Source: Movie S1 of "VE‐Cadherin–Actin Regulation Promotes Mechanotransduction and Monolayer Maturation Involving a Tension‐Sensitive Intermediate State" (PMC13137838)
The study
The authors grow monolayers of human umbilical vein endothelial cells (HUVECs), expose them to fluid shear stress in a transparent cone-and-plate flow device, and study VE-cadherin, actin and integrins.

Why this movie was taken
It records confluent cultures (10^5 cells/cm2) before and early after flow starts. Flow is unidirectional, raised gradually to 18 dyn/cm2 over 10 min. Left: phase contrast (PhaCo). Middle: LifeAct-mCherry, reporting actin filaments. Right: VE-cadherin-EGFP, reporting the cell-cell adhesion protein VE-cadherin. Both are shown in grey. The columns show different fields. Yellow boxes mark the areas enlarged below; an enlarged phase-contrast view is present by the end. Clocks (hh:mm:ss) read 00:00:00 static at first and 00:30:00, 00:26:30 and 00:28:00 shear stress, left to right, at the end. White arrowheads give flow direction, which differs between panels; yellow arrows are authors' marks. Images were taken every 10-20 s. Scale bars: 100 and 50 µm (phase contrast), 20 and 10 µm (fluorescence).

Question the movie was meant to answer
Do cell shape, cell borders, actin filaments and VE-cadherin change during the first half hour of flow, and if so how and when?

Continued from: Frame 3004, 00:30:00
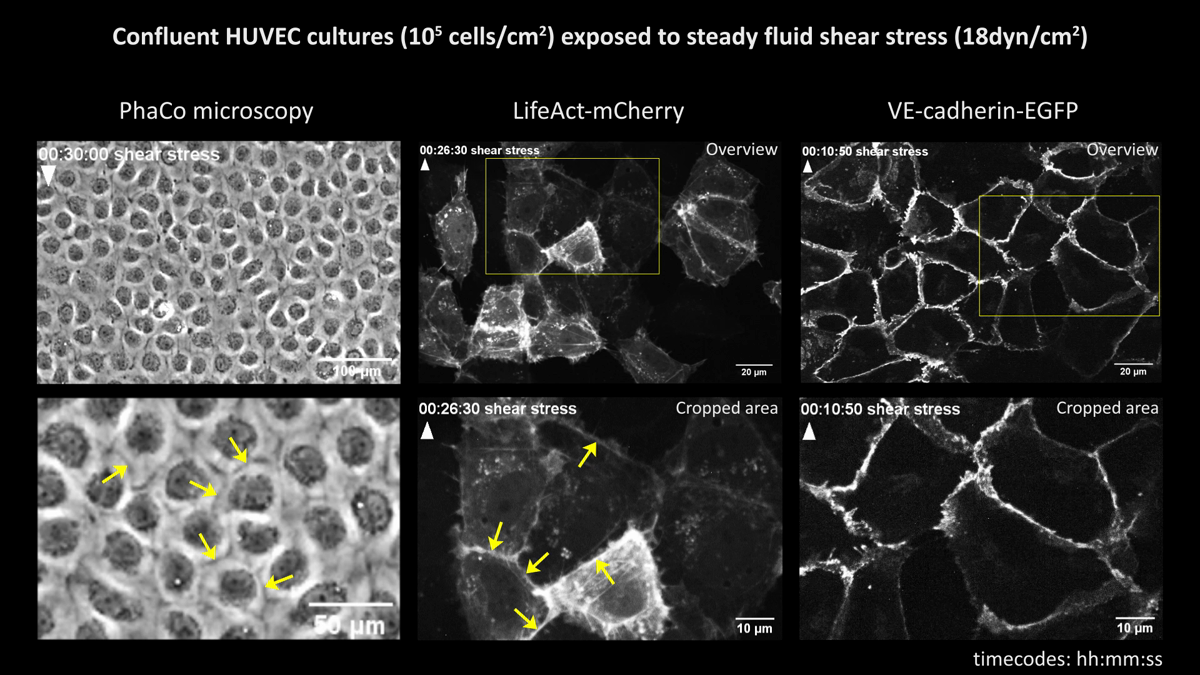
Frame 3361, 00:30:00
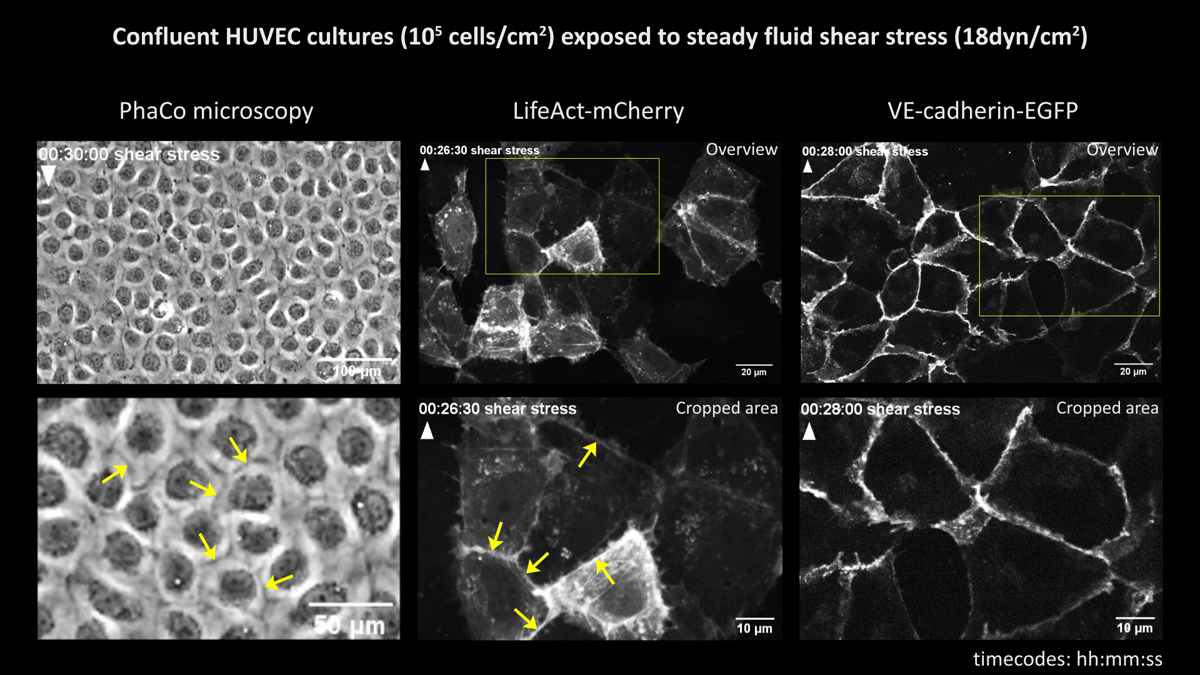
The endothelial cells extend the junction straightening under what is probably full shear, while VE-cadherin gathers in broad plaques where several cells meet. By 15:40 the borders the authors mark are long, smooth lines, and serration across the field falls to about 30% below its static level by 24:10 and stays low. The broad, doubled contact above the central cell narrows to one line by 20:10, and cells left of the enlarged area become rounded polygons with thin, even outlines by 24:10. This fits actin along the border supporting the contacts, as LifeAct suggested in another field; whether tension on VE-cadherin rises or falls is not shown.

At the central corner, the serrated contact begins to fill by about 15:40, is a speckled triangular plaque by 20:10 and remains at 28:00; another appears at the left corner by 24:10. The right-hand border also broadens late. Total VE-cadherin signal in the enlarged field barely changes, so existing protein is probably being rearranged. The plaques are probably small lamellipodia overlapping neighbours, so protrusion seems to be redistributed to corners rather than stopped, though corner tension or focus could contribute.

Some lower borders remain serrated. The dark oval area beneath keeps a faint continuous VE-cadherin edge, so it is probably a low-expressing cell, though a gap cannot be excluded. The borders still show no shift toward the flow axis.

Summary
Endothelial cells form a sealed sheet in which VE-cadherin joins neighbours and links to contractile actin. At rest the HUVECs are cobblestone-shaped, with serrated VE-cadherin borders that already remodel before flow, and varied actin.

Under shear, the borders and cortex respond before cell bodies align. The diagonal VE-cadherin border straightens by 4:30 to 6:30, and serration across the field is about 30% below its static level by 24:10. In another field, dark phase-contrast borders increase by 8:10, relief around cell bodies rises and levels off by 13:30, and from 16:30 to 23:20 the border lines turn partly along the flow. In a third, LifeAct fades from the interior and forms cortical rims from about 3 to 6 minutes; the stacked cells' border is a sharp line by 26:30. Protrusions and VE-cadherin plaques persist, increasingly at corners where several cells meet.

The simplest model is that shear moves actin from inner fibres to the junctions while adhesion holds. Contacts then straighten because crosswise pull on them eases, because tension along them rises, or both. Other work favours easing: shear lowers tension through VE-cadherin (cited in PMC5680264), and early TNF treatment of HUVECs gives junctional actin and linear VE-cadherin with myosin dephosphorylation (PMC12454053). Tension is not measured here.

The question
Mostly answered for timing. Borders, actin and VE-cadherin all change within half an hour: actin rims from about 3 minutes, VE-cadherin straightening from 4:30, phase-contrast borders by 8:10 and cell relief by 10 to 13:30. Corner plaques fill from about 15:40 to 28:00. Overall cell shape changes little: some labelled cells become compact or rounded, and nuclei do not elongate or align. Only the fine phase-contrast border lines gain a flow axis (32% within 30 degrees of flow before, 48% at 23:20 to 30:00); VE-cadherin borders in their field do not.

The fields differ, so the order of actin and VE-cadherin changes cannot be set. The static records (10, 20 and 14 minutes) show no comparable trend but are shorter than the flow records. Focus shifts at flow onset, LifeAct dims by about a fifth overall, and dark areas could be low-expressing cells or gaps.

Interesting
1. VE-cadherin fills speckled plaques at multicellular corners while nearby borders stay smooth, and total signal barely changes. Corners may be where protrusion persists, or where tension gathers VE-cadherin. I am confident of the pattern, unsure of the cause. Imaging LifeAct and VE-cadherin in the same cells, with Arp2/3 or myosin inhibited, would separate these.

2. Interior actin fades as cortical actin sharpens, although shear is often linked to more stress fibres in later stages. In the authors' companion movie, blocking ROCK without flow removes inner fibres and leaves actin at the borders, so a cortical shift need not mean higher tension; those borders look more ragged than here. I am moderately confident of the shift, with little confidence in the sign of the tension change. A VE-cadherin tension sensor with phospho-myosin staining over the first 15 minutes would test it.

3. Phase-contrast border lines turn toward the flow within 25 minutes, before nuclei or VE-cadherin borders do. Overlapping margins may be the first structure to read flow direction, or the lines may be folds drawn out by drag. I am confident of the shift in this one field, unsure of what the lines are. Rotating the flow direction, with membrane and VE-cadherin labels in the same cells and a static control, would tell.

